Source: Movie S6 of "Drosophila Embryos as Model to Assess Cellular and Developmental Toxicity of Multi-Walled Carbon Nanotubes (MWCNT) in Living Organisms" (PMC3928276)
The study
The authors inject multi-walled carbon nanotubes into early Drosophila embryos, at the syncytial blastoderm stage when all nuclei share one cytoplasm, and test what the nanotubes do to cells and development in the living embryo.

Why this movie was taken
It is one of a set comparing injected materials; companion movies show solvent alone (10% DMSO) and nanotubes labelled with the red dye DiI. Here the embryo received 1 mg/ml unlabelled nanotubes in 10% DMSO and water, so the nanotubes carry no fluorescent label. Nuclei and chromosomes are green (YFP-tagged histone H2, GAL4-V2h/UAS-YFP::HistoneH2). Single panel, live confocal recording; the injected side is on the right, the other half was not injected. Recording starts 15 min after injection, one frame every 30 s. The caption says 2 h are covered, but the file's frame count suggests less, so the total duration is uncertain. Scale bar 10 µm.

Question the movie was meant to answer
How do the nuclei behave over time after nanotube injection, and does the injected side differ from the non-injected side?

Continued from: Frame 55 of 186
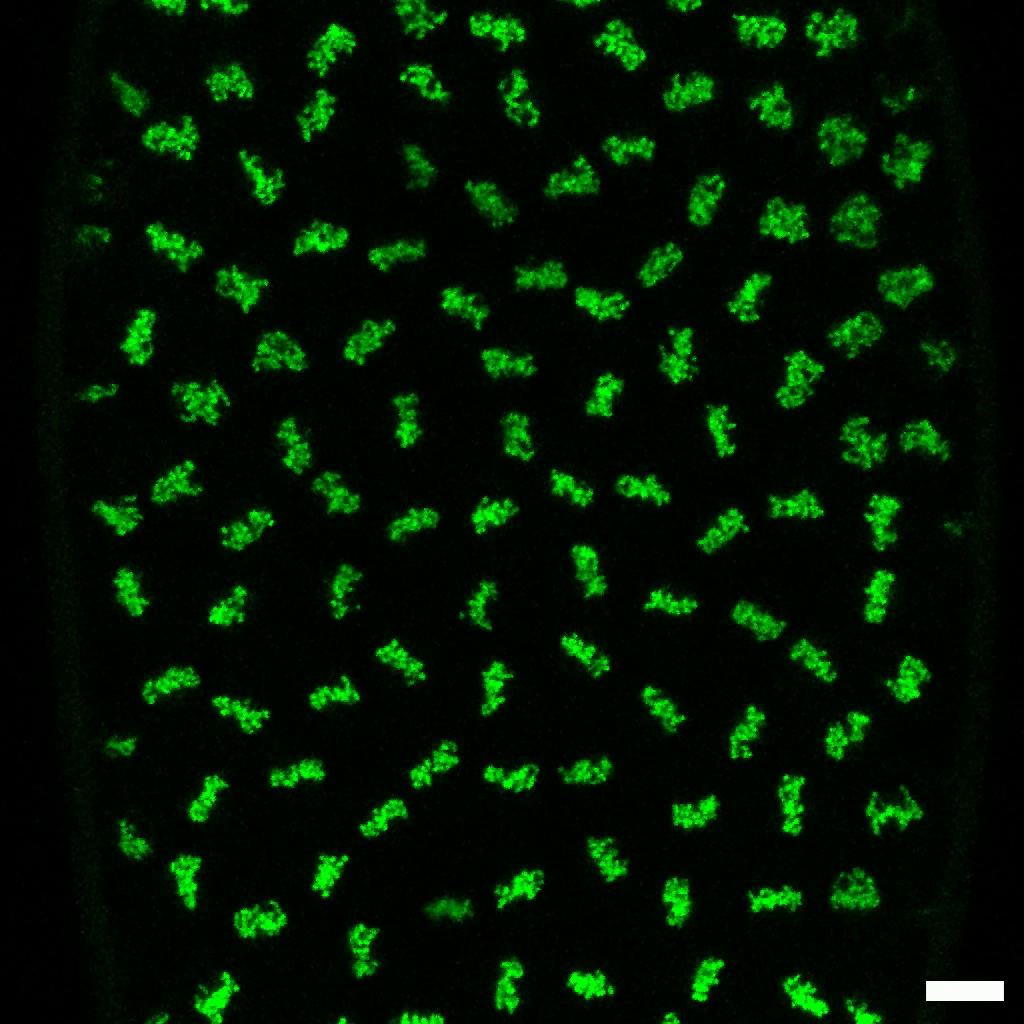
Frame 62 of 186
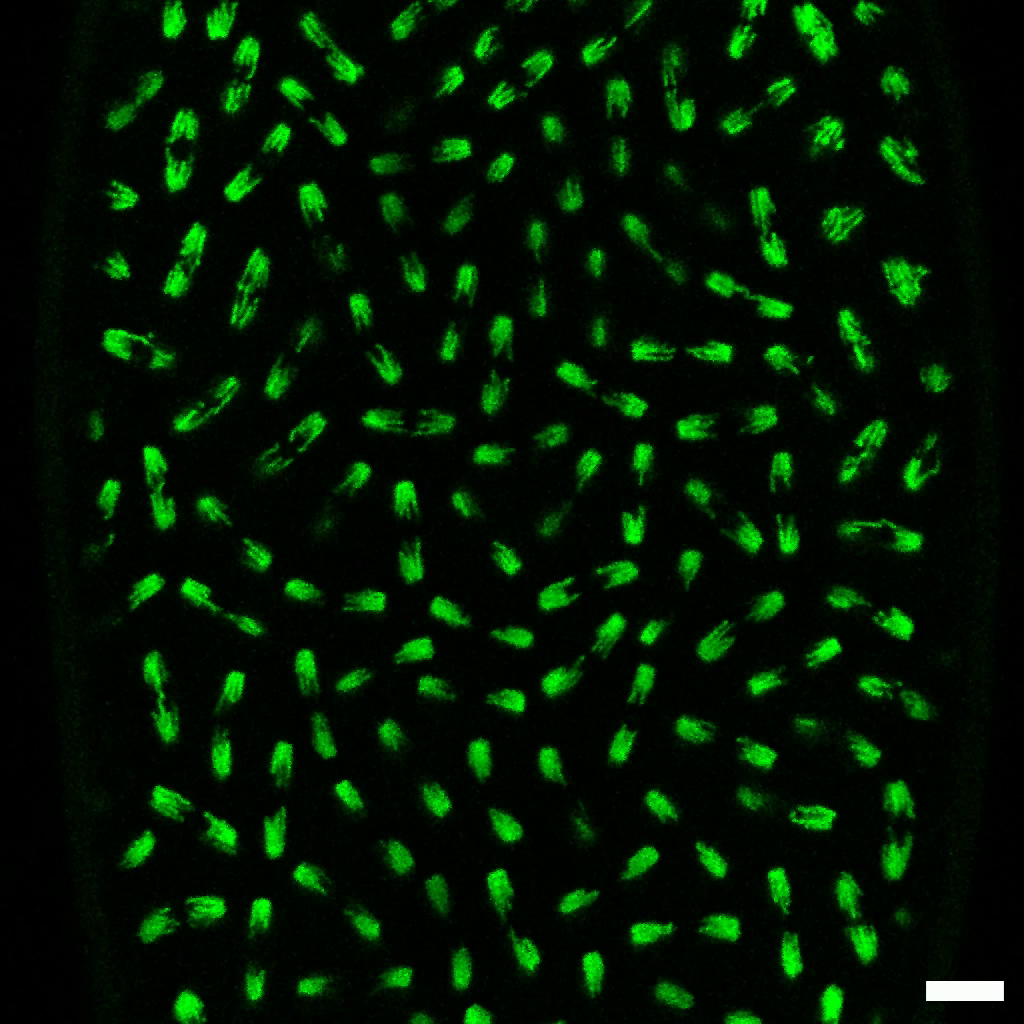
The nuclei hold their chromosomes at metaphase for roughly two minutes, then separate the sisters in a fast anaphase wave. The injected-flank cluster with ring-like chromatin gathers into plates within about 30 s, and the splayed figure also aligns and later divides, which argues against mitotic-entry arrest.

Anaphase begins at one end, where a few plates split first. Within a minute the wave runs through the middle and outward, so H2-YFP combs now stand about 8 µm apart in most pairs, while both flanks near the far end trail. APC/C activation probably spreads through the shared cytoplasm behind Cdk1. The injected flank is slowest, with several figures only starting to split, perhaps 30 s behind. The other flank lags too, so geometry or mild toxicity could explain this.

Thin strands link some sisters on both halves; whether they resolve needs checking. Before this split, nuclear density fitted cycle 12, so the daughters probably enter cycle 13.

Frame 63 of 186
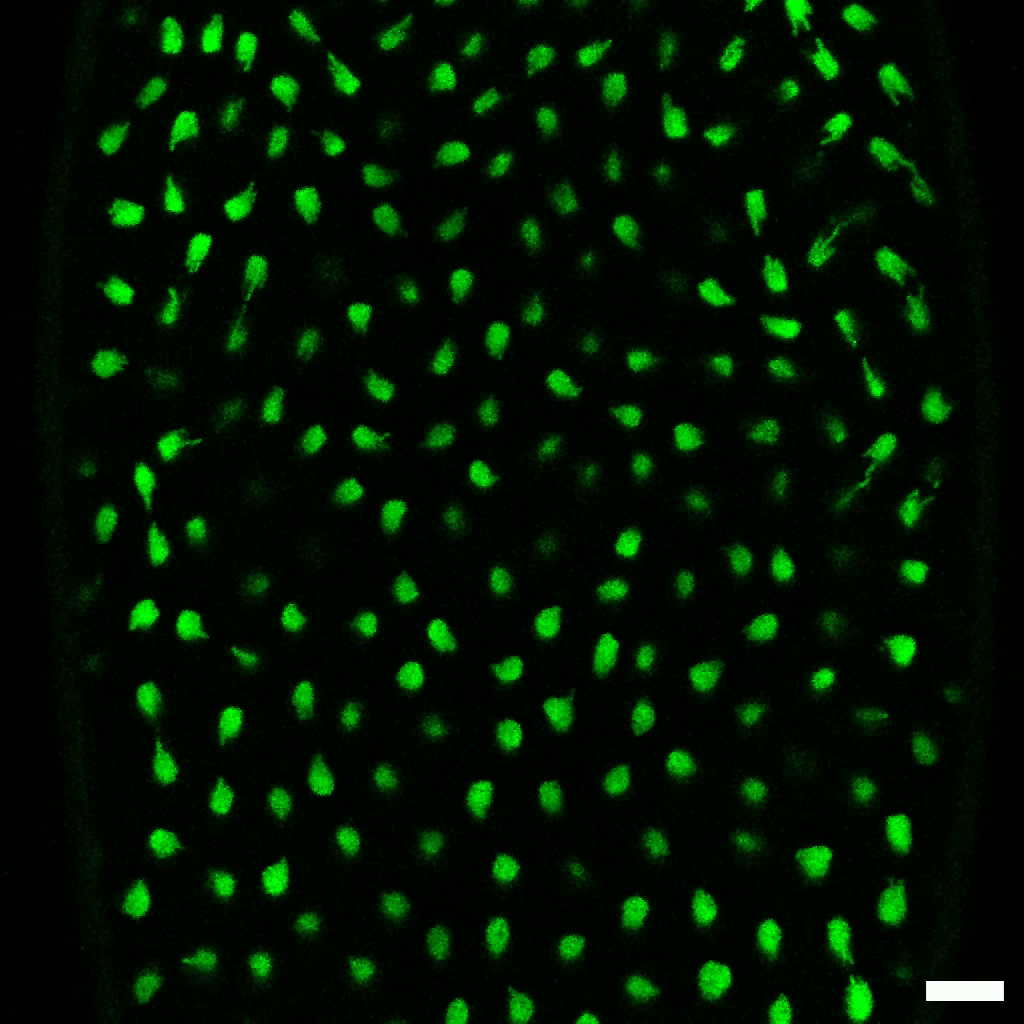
The nuclei leave anaphase and enter telophase across most of the field. In 30 s the H2-YFP combs have drawn in their arms and become smooth ovals, mostly 3–5 µm long. They are smaller than after the previous division and the visible sisters stand only about 8–9 µm apart, as expected when spindles shorten in a more crowded cortex.

The array again flows toward the end that led the wave, about 5–6 µm there and under 1 µm at the far end. This repeats the last mitosis and supports anaphase-linked cytoskeletal flow; rigid sliding of the embryo could not by itself move one end so much more than the other.

Several linked sisters have now parted, including a long, threaded pair on the injected flank. The late ring-like or unsplit figures there have mostly divided too, so the lag is a delay of roughly 30 s. Several pairs near the lagging end of that flank still have arms or thin strands, more than on the opposite flank, where one clear strand remains. Lagging chromatin or mild nanotube effects are both possible. Dim nuclei on both halves probably lie deeper.

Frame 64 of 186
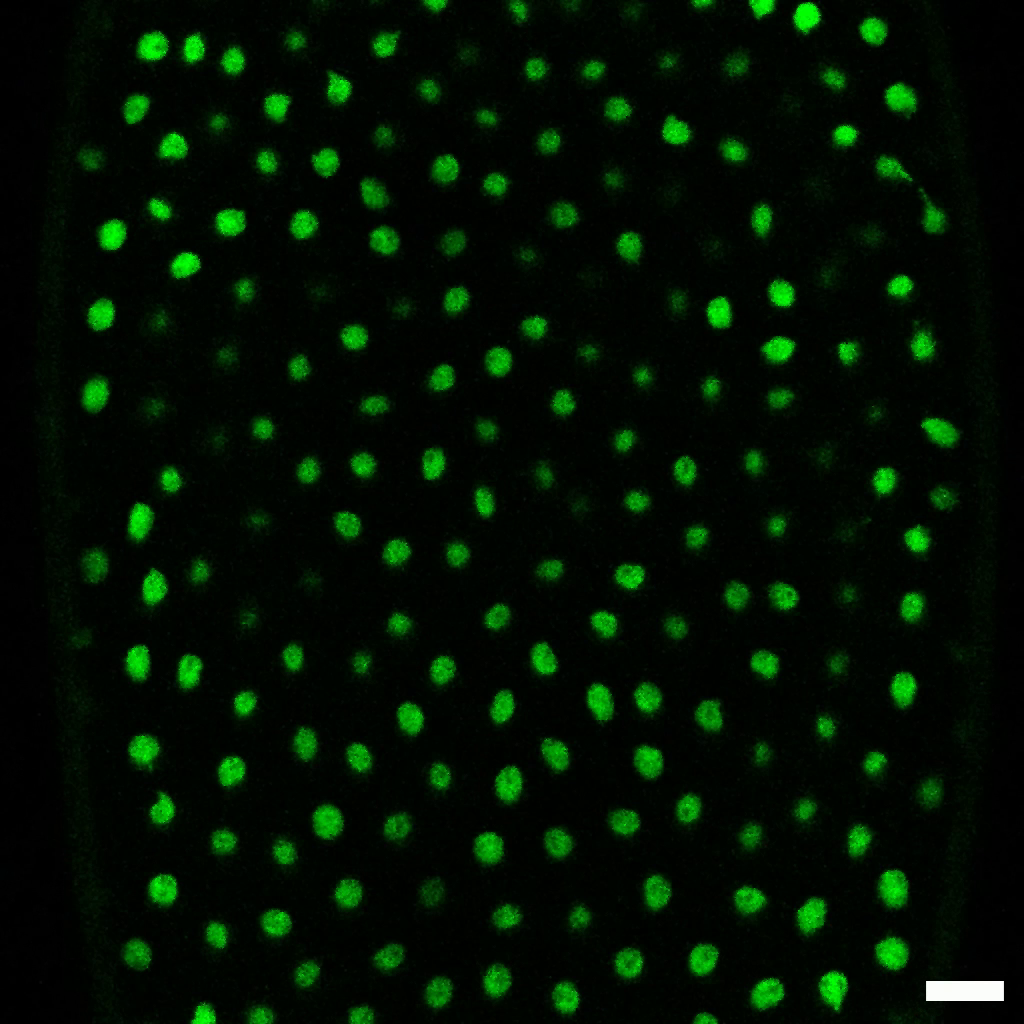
The nuclei are leaving telophase and starting interphase. Within 30 s, most pointed H2-YFP masses become rounder, slightly mottled ovals about 4–5 µm long, and many dim. The chromatin arms have probably been gathered inside re-forming envelopes, with decondensation just beginning; envelope and import are not labelled. Nuclei at the wave-leading end look largest, so they remain slightly ahead.

Nearly all the strands have resolved, including the clear one on the non-injected half and the long, threaded pair on the injected flank. One pair near the lagging end of the injected flank still has facing tails, drawn thin and apparently broken midway. This favours late separation of chromosome arms over widespread bridging, though a single lingering link cannot be assigned to nanotubes.

The array keeps flowing toward the leading end, about 6 µm there and now 1.5–3 µm at the far end, as after the previous mitosis. Several nuclei on both halves fade strongly, probably from greater depth as well as decondensation; whether they return needs checking.

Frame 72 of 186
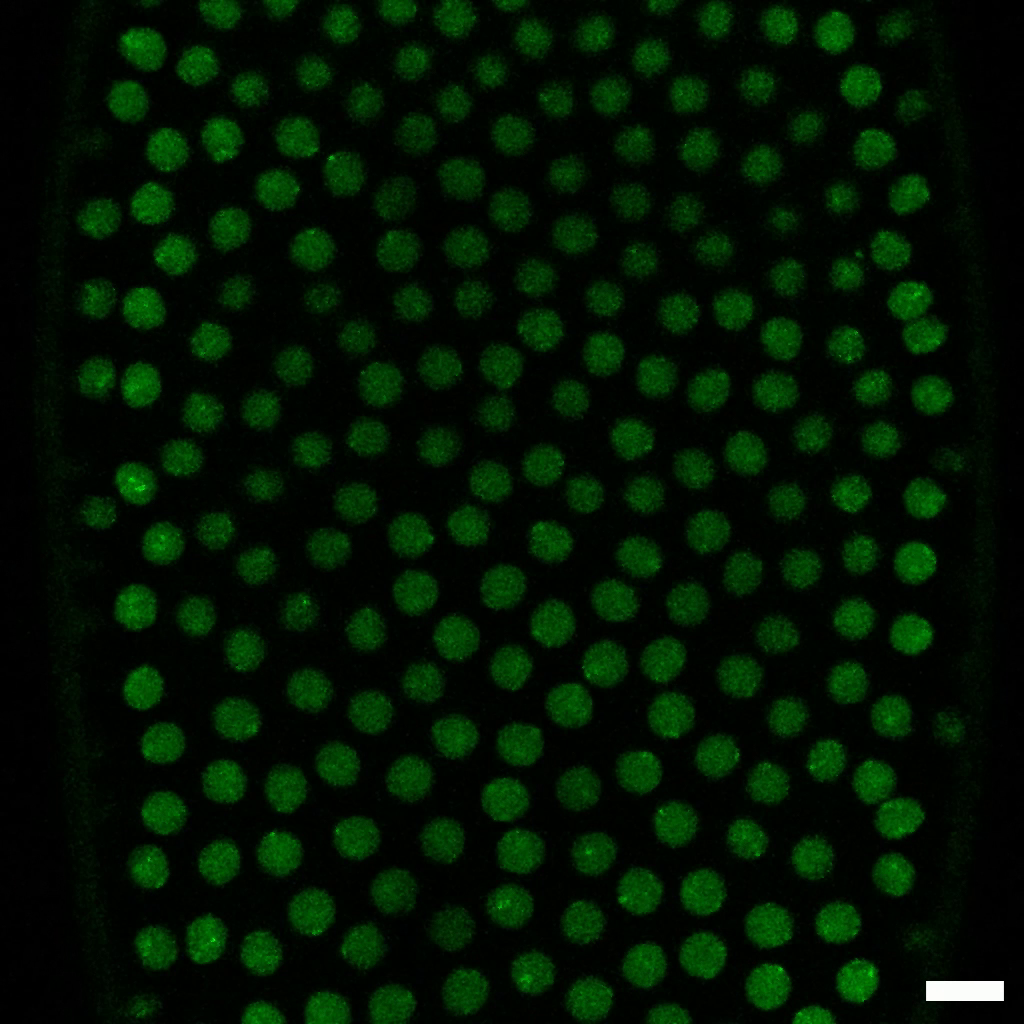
The nuclei have rebuilt interphase nuclei and probably entered S phase of cycle 13. Over about three minutes, the compact H2-YFP ovals become dimmer, even discs, mostly 5–6 µm across, consistent with chromatin decondensing as import inflates the nuclei. Small bright puncta on both halves may be heterochromatin, since threads are absent.

The array drifts about 3 µm farther toward the wave-leading end, then recoils, by about 10 µm at that end but only about 2 µm at the far end, and slows. This reversal repeats the previous cycle, and its gradient supports spindle-driven flow and cytoskeletal recoil over rigid sliding. Nearly all central dim nuclei reappear and enlarge as they do so, so most were probably below focus, not lost.

No linking thread remains visible, including at the last tailed pair. The injected flank has two touching nuclei, one elongated nucleus and a tiny dot beside another, perhaps a chromatin fragment. These isolated oddities need following, but both halves re-form well-spaced nuclei.

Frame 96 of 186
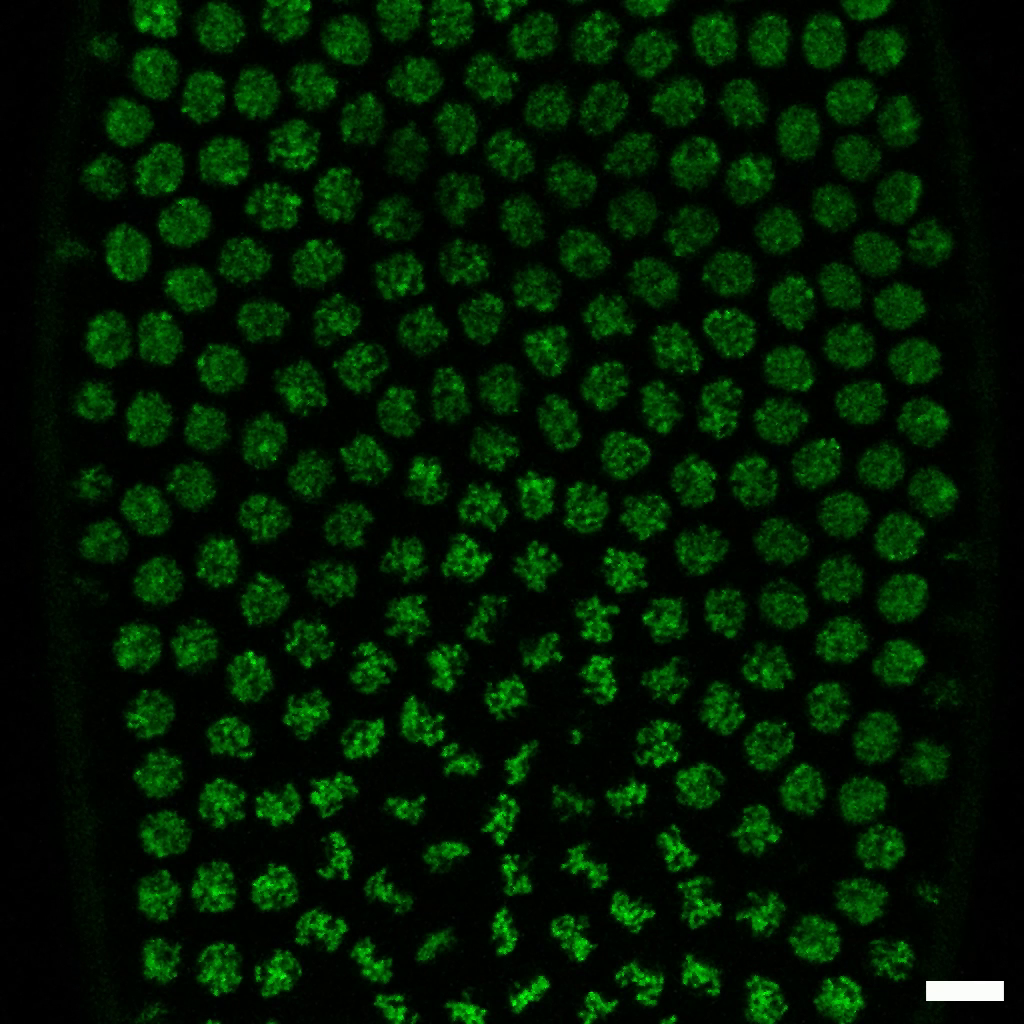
The nuclei complete a longer interphase and enter mitosis, with the wave starting in the middle of one end. They swell from about 5.5 to 7 µm, then H2-YFP turns granular over several minutes as chromosomes condense. Where mitosis leads, round outlines have become ragged bars, probably after envelope opening. Both flanks and the far end remain in prophase. This stage recurs after about 18 minutes, against 12 before, fitting normal cycle 13, when longer S phase and Chk1 slow Cdk1 activation.

On the injected half, two neighbouring nuclei behave differently. They swell normally at first, then shrink and brighten, become small irregular remnants and vanish from the focal plane, leaving a gap that neighbours only partly fill. They are sisters: both trace back to one late figure in the last mitosis, whose daughters lay at different depths. This resembles nuclear fallout, in which damaged nuclei drop inward. In other embryos, nuclei are also lost as adjacent pairs after a defective division (PMC13197460), so this one was probably faulty; nanotube toxicity is possible but unproven. The touching nuclei on that flank have separated and the tiny dot is gone, so those oddities did not spread. Both flanks lag similarly, so timing shows no clear injected-side defect.

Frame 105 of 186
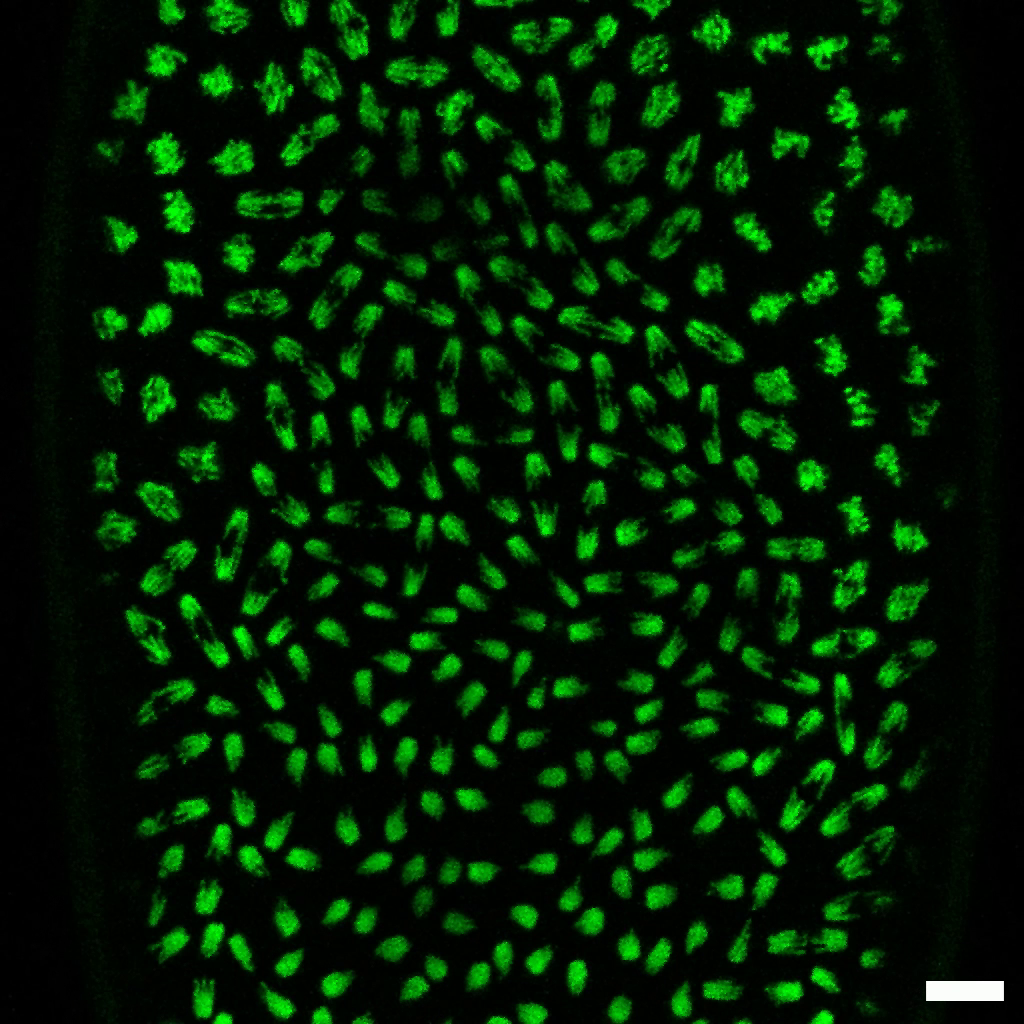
The nuclei finish aligning their chromosomes and divide again in a graded wave, probably mitosis 13, whose daughters would enter cycle 14. At the leading end, H2-YFP plates hold for about two minutes, then become elongated paired combs within 30 s and compact telophase masses a minute later. APC/C activity probably follows the earlier Cdk1 wave, because the regions that entered first also separate first. The anaphase front runs along the midline at about 1–2 µm/s, so one field now spans telophase, anaphase and, on both far flanks, metaphase. Anaphase recurs after roughly 18 minutes, as expected of normal cycle lengthening.

The injected flank lags more than the opposite one: near the far end, some of its nuclei stay round in prophase about a minute after their counterparts have condensed into plates, and its undivided band is wider. They do later condense, so this is delay, not arrest. Mild nanotube toxicity or an oblique wave could explain it. Fine trailing arms occur on both halves, typical of ongoing anaphase; whether any persist needs checking.

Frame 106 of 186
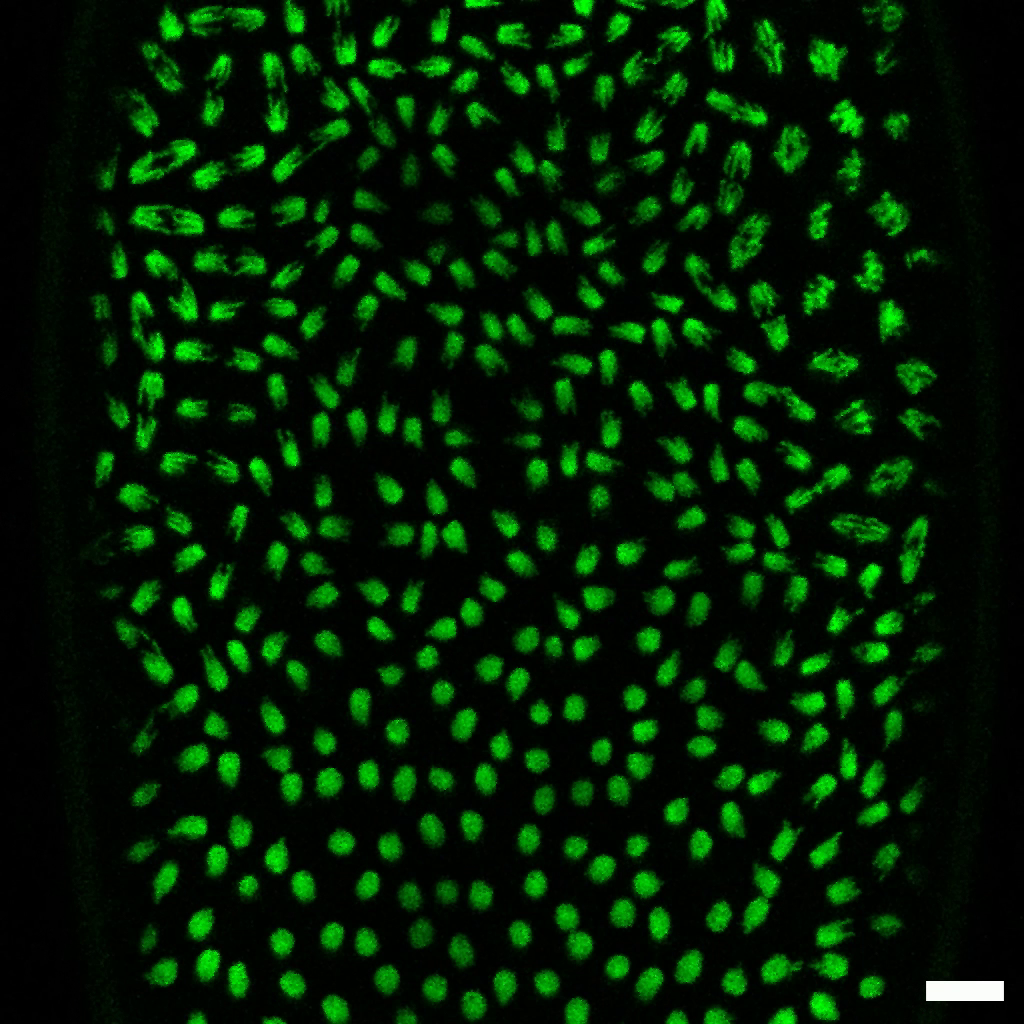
The anaphase wave has swept to the far end along the midline and across the non-injected flank. Nearly all that flank's plates have split within 30 s into paired H2-YFP combs or separate sister sets, as expected once APC/C activation triggers cohesin cleavage almost together in neighbouring nuclei. At the leading end, arms have been drawn in and the masses have rounded to about 4 µm ovals, probably as Cdk1 targets are dephosphorylated and envelopes re-form.

The injected flank now lags clearly. Near the far end, a band of its nuclei remains at metaphase, while their counterparts opposite are in anaphase or beyond. Nuclei at the band's edge are opening, so the front is still advancing, roughly 30–60 s late. The same side lagged in the previous mitosis; mild toxicity, injection itself or an oblique wave could explain it.

Most long-armed pairs have parted, although a few facing tails persist, mainly on the injected half. Flow toward the leading end has restarted, about 3 µm there and under 1 µm on the lagging flank, again accompanying anaphase.

